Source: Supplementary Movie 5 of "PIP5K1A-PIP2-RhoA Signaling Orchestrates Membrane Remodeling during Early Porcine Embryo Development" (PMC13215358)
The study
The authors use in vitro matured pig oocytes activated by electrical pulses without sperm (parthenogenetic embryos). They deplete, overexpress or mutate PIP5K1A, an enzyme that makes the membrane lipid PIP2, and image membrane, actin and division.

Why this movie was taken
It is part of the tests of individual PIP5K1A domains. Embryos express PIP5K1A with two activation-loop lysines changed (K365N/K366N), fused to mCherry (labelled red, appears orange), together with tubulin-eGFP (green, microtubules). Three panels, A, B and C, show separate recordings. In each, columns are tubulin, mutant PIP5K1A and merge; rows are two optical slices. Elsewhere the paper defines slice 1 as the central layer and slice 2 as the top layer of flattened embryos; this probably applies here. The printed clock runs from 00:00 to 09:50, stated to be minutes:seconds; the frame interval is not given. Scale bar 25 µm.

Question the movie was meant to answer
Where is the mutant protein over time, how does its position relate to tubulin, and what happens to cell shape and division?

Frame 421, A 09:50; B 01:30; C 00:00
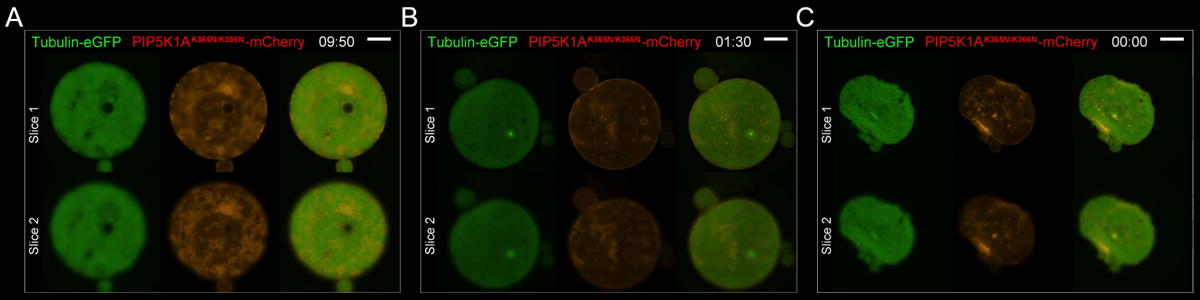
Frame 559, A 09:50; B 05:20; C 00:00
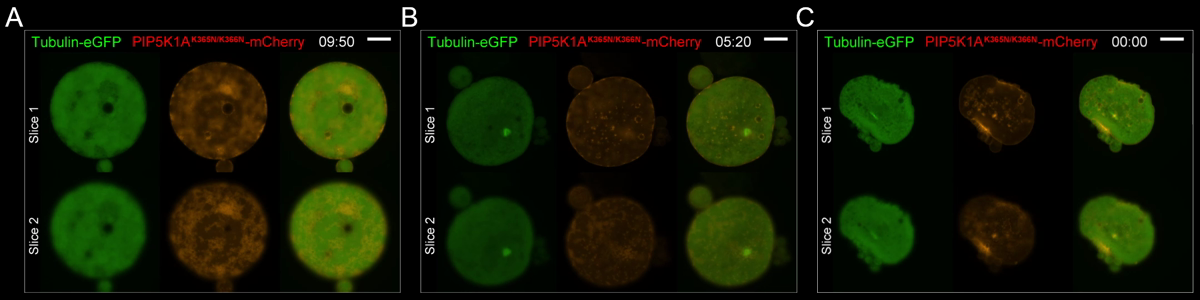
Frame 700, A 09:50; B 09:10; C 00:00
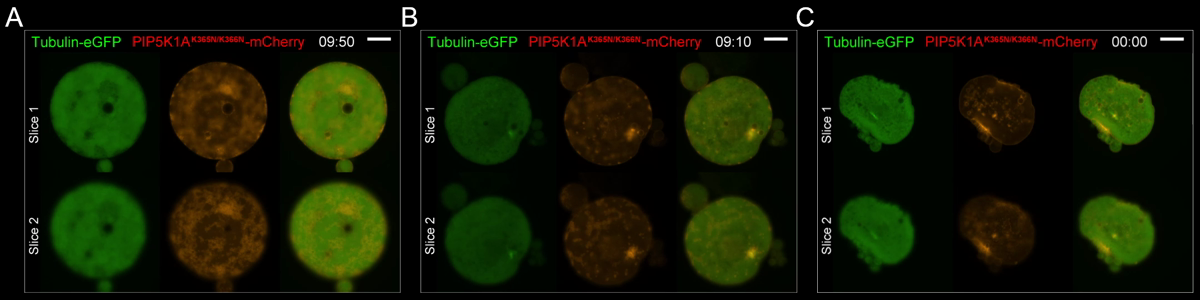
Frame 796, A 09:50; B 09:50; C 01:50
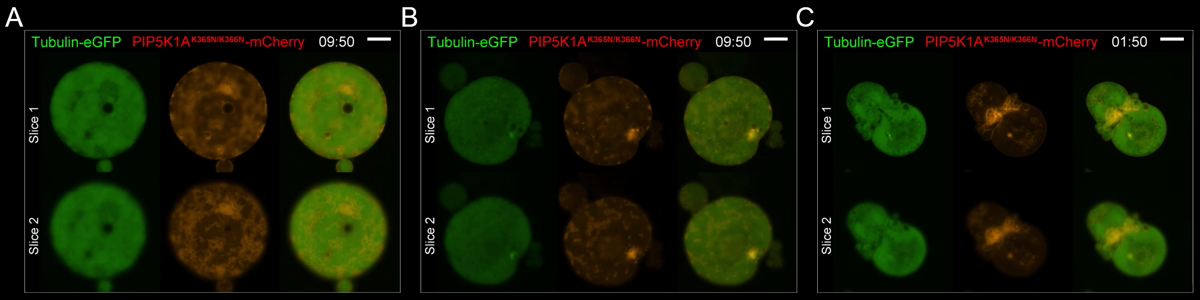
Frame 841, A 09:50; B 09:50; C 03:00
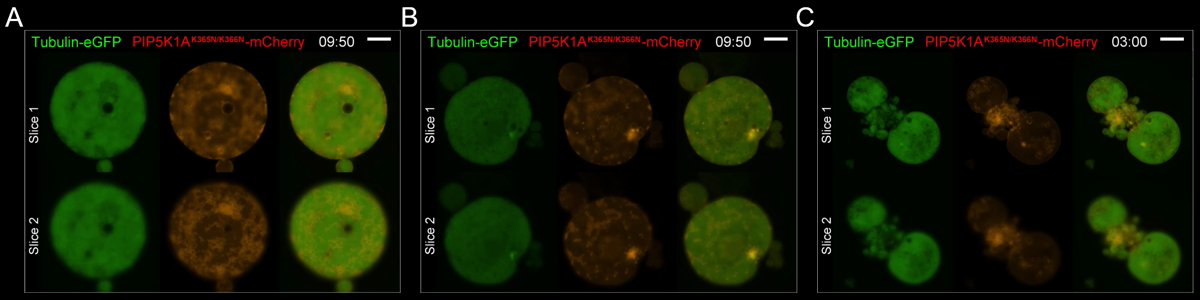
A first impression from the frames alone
Surface notch forms beside the mutant cluster while the tubulin remnant moves toward that surface. Frames: the mutant cluster compacts from about 05:00, the tubulin remnant shifts several micrometres toward the surface, and the nearest surface indents from about 08:00 into a one-sided notch still present at 09:50. The cluster comes first and the notch second, with no distinct mutant enrichment on the notch rim itself. Established: furrows normally follow RhoA cues from the spindle midzone and cortex, and PIP2 helps anchor furrow components. Inference: a membrane cluster might act as an ectopic contractile cue, might be pulled inward by the same contraction, or might be passive beside a spindle-induced furrow.

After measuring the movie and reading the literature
Notch forms beside spindle remnant and kinase cluster
In one dividing pig embryo a one-sided notch forms next to a patch of mutant lipid kinase, an event the paper's own legend already describes; the spindle was at that site before the patch, and another embryo makes a patch without a notch, so cause is not shown.

What cannot be tested comes first. There is no RhoA or myosin signal, no tubulin control without the mutant, and no local perturbation. The movie cannot show what causes the notch, and the sequence is seen in one embryo.

The event is real. In embryo B an off-centre spindle assembles by clock 01:10-01:40. Mutant PIP5K1A at that site is at background while the spindle is bright, starts rising near 03:40 and passes threshold at about 05:00, growing to three times background. The tubulin remnant moves about 11 µm outward relative to the cell, about 7 µm in the image frame. The notch starts at 08:10 and reaches 9 µm in both slices.

Two details qualify the first reader. The spindle comes before the cluster. From 07:40 the remnant is nearer the surface than the cluster, whichever threshold is used; before that, the answer depends on the threshold.

Embryo A also builds a cluster over a spindle, to 2.57 times background, but no notch forms. So 1 of 2 clusters is followed by a notch. A's remnant fades without moving outward, so A argues against sufficiency of the cluster but cannot choose between a spindle cue and a joint cue. In A the red is already raised at the first frame, so the order is untestable there. Movie S1Da has a one-sided furrow without mutant kinase, though with overexpressed actin probe.

My preferred reading, about 55%, is a furrow positioned by an eccentric spindle in a compressed embryo, with kinase gathering above it. Several measurements do not favour it. The cluster precedes the notch. Cluster and remnant lie at nearly the same angle. The notch rim has no extra mutant protein. Early flattening starts beside attached fragments. One control site showed some inward flow, and outlines deform in Movie S2 too. The loop mutant is recovered with RhoA in Fig 7B, so the authors' reading stays possible, about 20%.

The source paper already states the event in the legend of Movie S5B and calls the cluster the initiator. Figs 7, 8, 9, S7 and S8 do not show this recording. One-sided furrows from local cues or contractile sheets are known in other cells, as is PIP2-RhoA feedback. What remains is a caution: the legend's causal wording goes beyond one embryo, and the other embryo with a cluster does not support sufficiency.

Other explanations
1. The cluster initiates the furrow and recruits the remnant (authors), about 20%. For: cluster 3 min before notch; puncta converge; loop mutant co-precipitates with RhoA. Against: 1 of 2 embryos with a cluster has no notch; spindle present first in B; remnant ends beyond the cluster; no rim enrichment.
2. One cortical or cytoplasmic flow carries both, neither causal, about 13%. For: convergence, cell drift. Against: remnant and cluster keep a 3-4 µm offset. Not separable in two slices.
3. Attached fragments or compression set the notch site, about 10%. For: fragments at 16-24 deg, flattening from about 03:20 at 10 deg, A's attached body is on the other side, S2 outlines also deform. Against: the notch is centred at 29-34 deg, on the remnant.
4. Imaging artefact, about 2%. Against: two slices, two channels, steady deepening after re-centring.

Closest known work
PMC13215358 (opened; source) is the nearest: the same event, with a causal claim. What is left as new is only the measured order and positions in one embryo and the 1 of 2 count.
PMC5177604 (opened at passages): local optogenetic ECT2 gives a unilateral furrow in human cells; same geometry from a local cue, no PIP kinase.
PMC6726632 (opened at passages): PIP2-RhoA feedback at the furrow; cites that kinase-deficient PIP5K impairs cytokinesis; no cluster beside a remnant.
PMC12013513 (opened at passages): unilateral furrowing in the C. elegans zygote, with ring-directed flows; no PIP5K.
PMC9016623 (opened at passages): unilateral furrows in flattened multinucleate Dictyostelium, with a myosin sheet.
PMC12886786 (opened at passages): PIPKIγ and septins at the midbody; later stage, other isoform.

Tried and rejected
Solidity-based notch depth rejected: the polar body entered the mask; replaced by radial contour. Bleed-through: rejected. Rim enrichment: not found. Cluster sufficient for a notch: contradicted by A, 1 of 2. Remnant always nearer the surface: narrowed to 07:40 onward after the threshold test. Pure drift: rejected, though it contributes about 4 µm to the 10.8 µm. Clock: spindle assembly and loss within minutes seems fast for a pig zygote, so the printed unit may be wrong (inference; a check did not settle it); only order is used.

